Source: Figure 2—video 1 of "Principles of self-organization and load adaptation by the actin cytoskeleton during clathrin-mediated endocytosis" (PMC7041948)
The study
The authors combine computer models of membrane and actin with live-cell imaging, molecule counting and electron tomography to ask how branched actin networks produce force at endocytic sites in human cells.

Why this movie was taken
It belongs to the development of a fluorescence standard for counting GFP-tagged molecules in living cells. Human induced pluripotent stem cells on matrigel-coated cover glass transiently express FKBP-60mer-GFP, a self-assembling protein nanocage of 60 subunits, each carrying GFP and FKBP. A membrane-targeted FRB variant is co-expressed; the rapamycin analog AP21967 (here 0.5 nM) links FKBP to FRB, giving an inducible plasma membrane tether. White signal on black is GFP. One panel: a single confocal Z slice from a spinning disk microscope, 1 s between images. The file has 119 frames, of which about 99 are distinct, so some repeat; no clock is printed. Scale bar 2 µm.

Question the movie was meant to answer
How do the GFP nanocage particles behave over time in cells treated with this dose of the tethering drug, and can individual particles be followed?

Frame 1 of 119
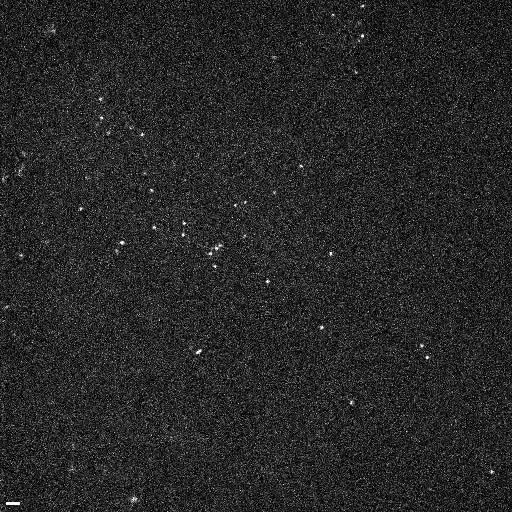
These stem cells are building their own brightness standard: FKBP-GFP subunits self-assemble into 60-subunit cages, so each complete cage carries a known number of GFPs and its intensity can calibrate counts of endocytic proteins. A cage is only tens of nanometres across, far below the resolution limit, and should appear as a single spot. Untethered, it should diffuse through the cytosol; in other human cells free cages of this design move at about 1 µm²/s and blur into haze at ordinary spinning-disk exposures (PMC12148025). AP21967 bridges its FKBP to FRB on the plasma membrane, and because each cage carries many FKBPs, even a low dose could hold it by one or several links. The experiment asks whether 0.5 nM slows cages enough to follow them individually.

At the start, the cells already show roughly forty spots in this plane, about thirty of them compact and bright, over a weak, even haze. That fits low expression with much of the visible GFP assembled, although free subunits or fast cages could hide in the haze. Compact spots are probably cages already slowed at or near the membrane. Brighter or elongated ones may be neighbouring cages, aggregates, or one cage moving during exposure, and the hazy patches are probably out-of-focus cages or internal compartments. Cell borders are unlabelled, and one image cannot prove tethering; persistence over the coming seconds will be the better test.

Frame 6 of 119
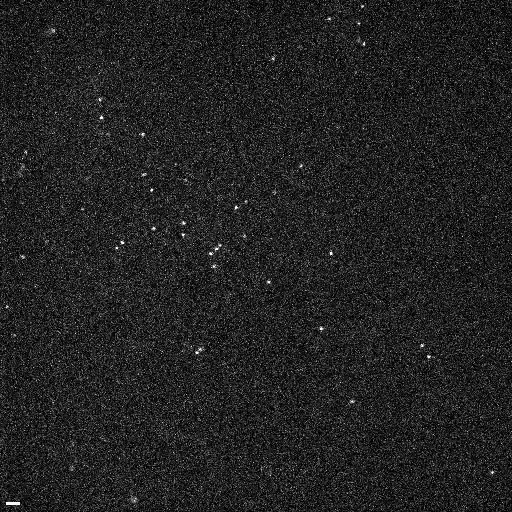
The membrane now appears to be holding most of these cages: over about five seconds the well-separated spots keep the same arrangement, each shifting only a few tenths of a micrometre or less. In other mammalian cells, free cytosolic particles about 40 nm across usually wander a micrometre or more within a second, so this persistence favours tethering, probably through several FKBP–FRB links per cage. Without a drug-free comparison, trapping in the cortex or in compartments remains possible.

Mobility is uneven. In one outlying cluster, spots shift by roughly a micrometre, perhaps on fewer links or on a moving membrane. A faint spot within the main group disappears after the first image, as expected of a cage leaving the slice. Others sharpen or dim, more likely by moving in focus than by bleaching, which should dim 60 GFPs gradually.

The bright elongated spot contracts, then resolves into two about 0.7 µm apart, so it was probably two neighbouring cages rather than one moving cage.

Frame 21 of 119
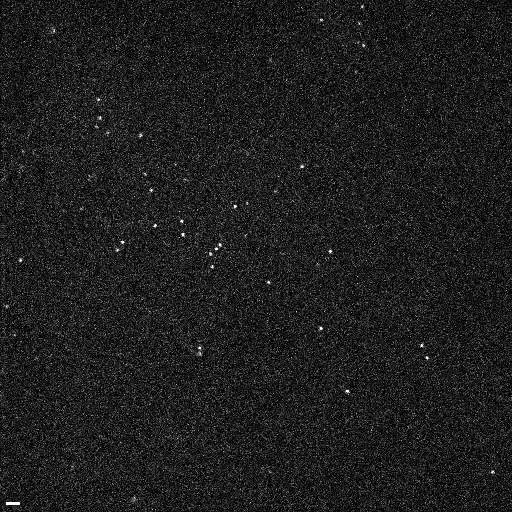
The tethers keep holding most cages: over roughly 12–15 s the diagonal row of three and many isolated cages move less than about 0.4 µm. Taken as diffusion, that is at most a few thousandths of a µm²/s, far below the roughly 1 µm²/s of a singly lipid-anchored protein in other mammalian cells (PMC3325267). Several FKBP–FRB links, cortical confinement, or both could slow them this much.

A minority are more mobile. One isolated cage advances about 1.6 µm in small, mostly same-direction steps, and another creeps about 1 µm. Fewer links, local membrane flow or slow transport could each explain this; one track cannot separate directed motion from a chance random walk.

The close pair repeatedly draws into one unresolved spot, turns and separates, so it is two cages. Two slow wanderers can stay this close for some 15 s by chance, without any shared enclosure. For calibration, such a merger would count as one double-bright cage.

The haze across the whole field has faded by about a fifth since the start, while the steady cages have kept almost all their brightness. Cages and whole-cell cage fluorescence bleach at the same rate in other work (PMC12148025), so the haze is probably mostly background fluorescence rather than free cages.

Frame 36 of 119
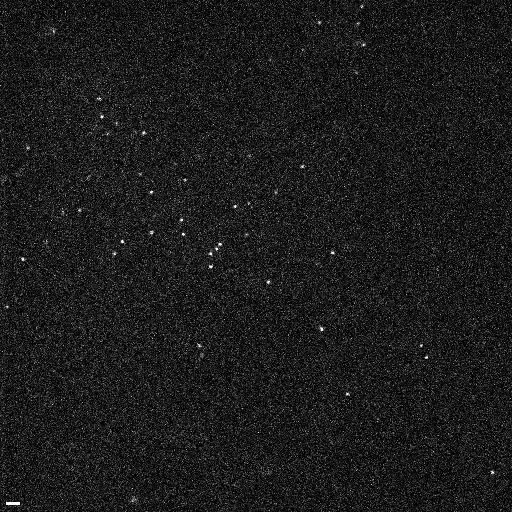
The tethered population stays in place: the diagonal row and several isolated cages have moved no more than a few tenths of a micrometre over roughly 12–15 s, so individual tracks can span at least half a minute. Because neighbouring cages stay put while others wander, the movement comes from individual cages rather than drift of the whole cell.

One cage creeps about 1 µm. Another moves about 0.7 µm from a nearly fixed partner, first sideways and then in a new direction, as slow diffusion on fewer links would produce. The close pair spreads from about 0.9 to 1.5 µm while one member dims, so these cages are probably not bound together, and their spreading is what two independent slow walks would give.

One cage in the main group fades over several seconds and then recovers. Bleached GFPs would not normally return, so it probably left focus as the membrane undulated. Another cage brightens within about two seconds and then persists, probably by entering the slice.

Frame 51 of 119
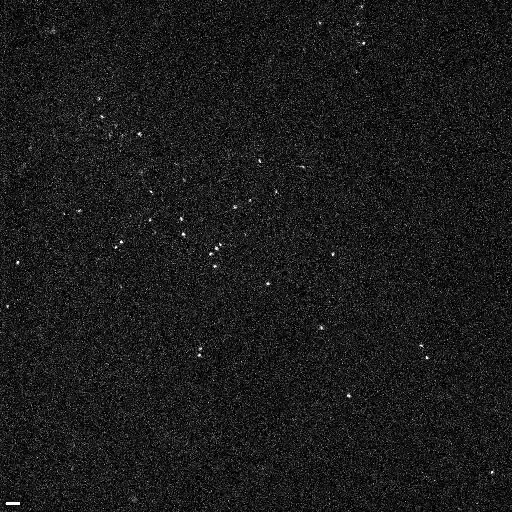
The membrane keeps most cages followable through another roughly 12–15 s. The diagonal row of three barely moves, while a neighbouring cage shifts about 0.5 µm, so mobility differs even between cages only a micrometre or two apart. Link number, cortical obstacles or membrane shape could cause this.

One faint cage sharpens while advancing about 1.7 µm in mostly same-direction steps, probably along membrane that brings it into focus. Slow transport is possible, but chance still cannot be excluded. Another cage closes on its nearly fixed partner, from about 2 to 1.1 µm.

The close pair first widens to nearly 2 µm, then closes to about 1 µm as its dimmed member brightens again. The recovery supports defocus over bleaching, and the reversal fits two cages wandering separately. Inside the main group a cage comes into view about 2 µm from an established one, and the two then stay visible together in most images, the older one dimming and recovering twice. They are therefore two cages, each moving in and out of focus, and not one cage hopping. A bright spot seen only briefly may be an unbound cage crossing the slice.

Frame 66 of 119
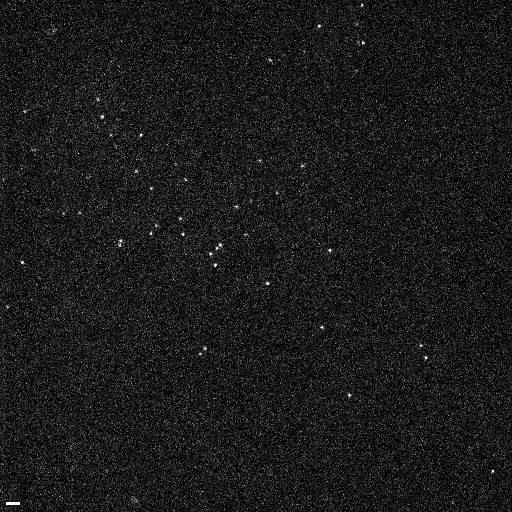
The tethered cages remain individually followable through another 12–15 s: the diagonal row barely shifts, while isolated cages elsewhere wander about 0.6–0.7 µm. The uneven mobility therefore persists, as differing link numbers or local obstacles would predict.

One pair near the main group opens from about 1.1 to 1.5 µm, then one cage swings around its brighter neighbour as their gap shrinks to about 0.7 µm. The cages may be meeting by chance; a fixed link is unlikely because the spacing changes. Another pair narrows from about 1.9 to 1.3 µm, widening again partway, with one cage wandering about 1.2 µm. That reversal favours random motion over steady attraction.

A cage appears within about two seconds and stays nearly in place, as expected if one enters focus already tethered; fresh capture is also possible. Another dims and recovers within seconds, again arguing for focus changes. The number of visible cages is unchanged, and the steadiest have lost less than a tenth of their brightness since the start, so bleaching and detachment have not depleted the population.

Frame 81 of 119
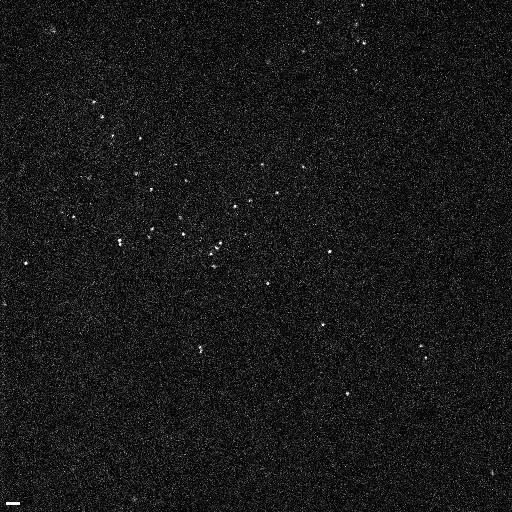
The membrane keeps most cages in place for another 12–15 s: the diagonal row and several isolated cages stay within about 0.3 µm, while one near the main group's edge wanders about 1 µm and another about 0.7 µm. Tracks of the steadiest cages therefore now run for over a minute.

The cages that came within about 0.7 µm last interval part briefly, merge for a few seconds, then separate to about 0.5 µm with a changed alignment. Lingering this long could reflect a shared membrane domain, but cages this slow would often stay so close for ten seconds by chance. Another pair draws together from about 1 to 0.6 µm and cannot be resolved for about five seconds midway, so each would temporarily count as one overbright cage.

In a third pair, about 1.2 µm apart, one cage dims as its neighbour brightens. Opposite changes argue against simple bleaching or a focus shift of the whole field; probably the membrane tilts or ripples locally. Elsewhere a faint cage at the group's edge disappears early, through defocus or release.

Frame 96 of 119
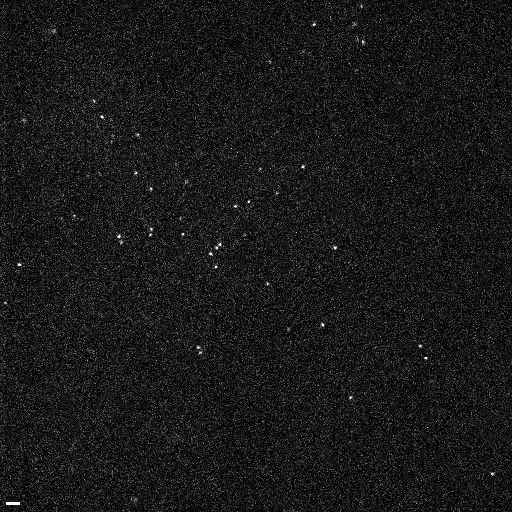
Tethering probably still holds most cages: over another 12–15 s the diagonal row stays within about 0.2 µm, extending those tracks to about 80 s. Link number alone may not explain such stillness. In fluid model membranes the drag of separate tethers simply adds (PMC8517973), so sixty links at most could slow a cage by roughly sixtyfold compared with one; the row is slower than that would predict and may also be caught on the cortex or another fixed structure.

Other cages keep moving. One isolated cage creeps about 0.9 µm, mostly in one direction in small steps, while cages on the opposite side of the group move 0.7–0.9 µm in different directions. That rules out whole-field drift, but it cannot separate slow membrane flow from diffusion on fewer links.

One tight pair opens from about 0.5 to 0.9 µm within a few seconds, draws back to about 0.6 µm as one partner blurs, then reopens, so these cages are not rigidly joined. A second pair holds near 1.3 µm, then closes to about 0.7 µm late. Its lower cage brightens while the upper one dims, before the two become similar again, supporting local focus changes as the membrane moves. Elsewhere, one cage blurs and another dims in place while others sharpen, so defocus still explains the fading better than bleaching.

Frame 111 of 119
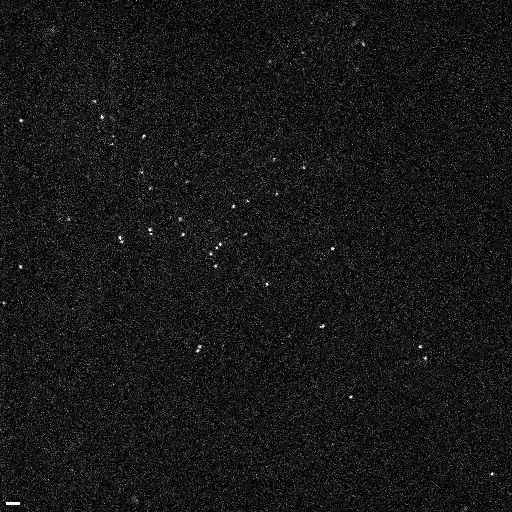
The tethers still hold most cages through another 12–15 s: the diagonal row stays within about 0.2 µm, so its cages have been followable for roughly 90 s. Mobility remains a property of individual cages. Two cages at the edge of the main group each move about 0.9 µm, while one between them and the row stays put. Probably the fastest is a single faint cage that advances about 1.5 µm within a few seconds, drifts back, then advances again, a reversal that favours diffusion on few links over steady transport.

One close pair, mostly 0.6–1 µm apart, repeatedly changes its alignment without lasting separation, as two slow, independent cages could over so short a time; a shared small membrane domain remains possible. A hazy cage appears below the group, sharpens, wanders about 1.3 µm over some ten seconds, then is lost. That is too slow for free cytosolic diffusion, so it was probably weakly tethered or in a compartment passing through focus. Elsewhere a bright outlying cage fades to nothing within a few seconds, and a faint spot is back in the same place some five seconds later, so it more likely left focus than was released, while a blurred cage sharpens.

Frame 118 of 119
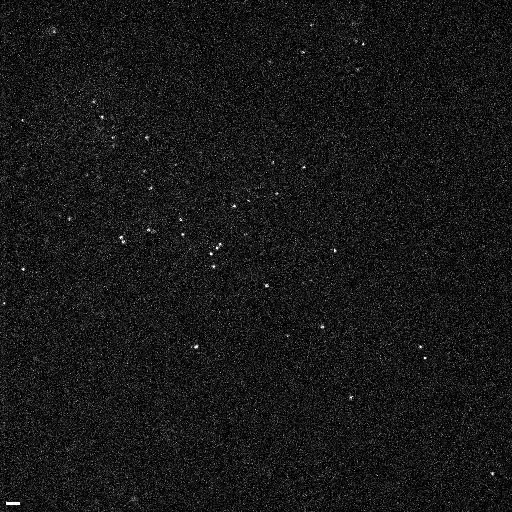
The tethers hold to the end of the recording: over this final stretch of roughly six seconds the diagonal row hardly moves, so its cages have been followable for nearly the full 100 seconds. Elsewhere, isolated cages wander only about 0.4–0.6 µm.

The close pair below the main group opens from about 0.7 to 1.2 µm, then closes within about three seconds into one bright, unresolved spot. This quick reversal fits two separately mobile cages in a shared region, and counting that final spot alone would overestimate one cage's brightness. Another pair changes alignment as one partner dims. A bright outlying cage fades and returns faintly in place, more likely defocus than bleaching, while a hazy spot seen only once may be an untethered cage crossing the slice.

At 0.5 nM, then, many cages can be tracked individually with uneven mobility. Without drug-free or other-dose data, this movie cannot show how much of the slowing is due to the tether.

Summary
FKBP-GFP subunits self-assemble into 60-GFP cages, and AP21967 can link each cage's many FKBPs to FRB on the plasma membrane. About 45 spots are visible at the start and a similar number at about 98 s. In other human cells, free cages of this design diffuse at about 1 µm²/s and mostly blur into haze (PMC12148025). Here the cages are some hundredfold slower or more: about half of those tracked for a minute or longer behave as if diffusing below 0.001 µm²/s, and a mobile minority at about 0.005–0.013 µm²/s.

A diagonal row of three cages stays within about 0.2 µm from first to last image, and two outlying cages hold a spacing of 1.7–2.0 µm. Others creep or wander by 0.5–3 µm. One moves about 1.6 µm by roughly 17 s, then drifts partly back, so neighbours differ in mobility.

Close pairs merge and separate repeatedly; one starts as an elongated spot, opens to nearly 2 µm, and ends merged. Several cages fade and recover in place, which suggests focus changes. Steady cages lose only about 8% of their brightness, while the haze across the whole field fades by over a third. Because cages and whole-cell cage fluorescence bleach alike (PMC12148025), most of that haze is probably background, not free cages.

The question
Individual particles can be followed at 0.5 nM, and the movie answers that part clearly. Roughly three quarters of the spots seen in the first three seconds can be linked through to the final seconds. The diagonal row and several isolated cages are recognisable in frames 1, 21, 66, 96 and 118, spanning about 98 s. The 1 s interval suffices because most move less than their spacing between images.

Behaviour is answered only partly. Most cages are nearly fixed or slow, and a minority wander, dim, or enter and leave the slice. Close pairs swap or merge, making some tracks ambiguous (frames 1 and 118). Without drug-free or other-dose cells, or a membrane marker, the slowing cannot be assigned to the tether; immobile cages also occur without any tether in other cells (PMC12148025). The movie also cannot show that each spot is one complete cage.

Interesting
1. Almost immobile cages lie close to wandering ones. In fluid model membranes the drag of separate tethers adds (PMC8517973), and one lipid anchor in cells moves at about 1 µm²/s (PMC3325267), so even sixty links should leave about 0.02 µm²/s. Link number alone therefore probably cannot hold the stillest cages. They could be caught in the cortex, on adhesion or endocytic structures, or be cages from dead cells stuck to the matrigel. Confidence is moderate. Dose series, drug-free controls, actin and membrane markers, and actin depolymerization would help separate these.

2. A few cages creep mostly one way, including one on the left side of the main group that moves about 2 µm over the movie, and an outlying one that moves about 3 µm. Given how far each wanders from second to second, chance alone could produce the first; the second is less likely by chance, but it is the most extreme of about forty tracks. Slow cortical or membrane flow is possible; confidence is low. Track many cages, test displacement against time, and inhibit myosin or actin assembly.

3. Some pairs stay near each other for tens of seconds while repeatedly separating. They need not share a membrane domain: two independent cages with the measured mobility would stay within the observed spacing for the whole movie about a quarter of the time for two of the pairs. A third pair, which closes from 2.4 to about 0.7 µm, is less expected, but these pairs were noticed because they were close. Confidence in confinement is low. Faster imaging with a membrane dye, and comparing all pair lifetimes with simulated independent diffusion, would test this.

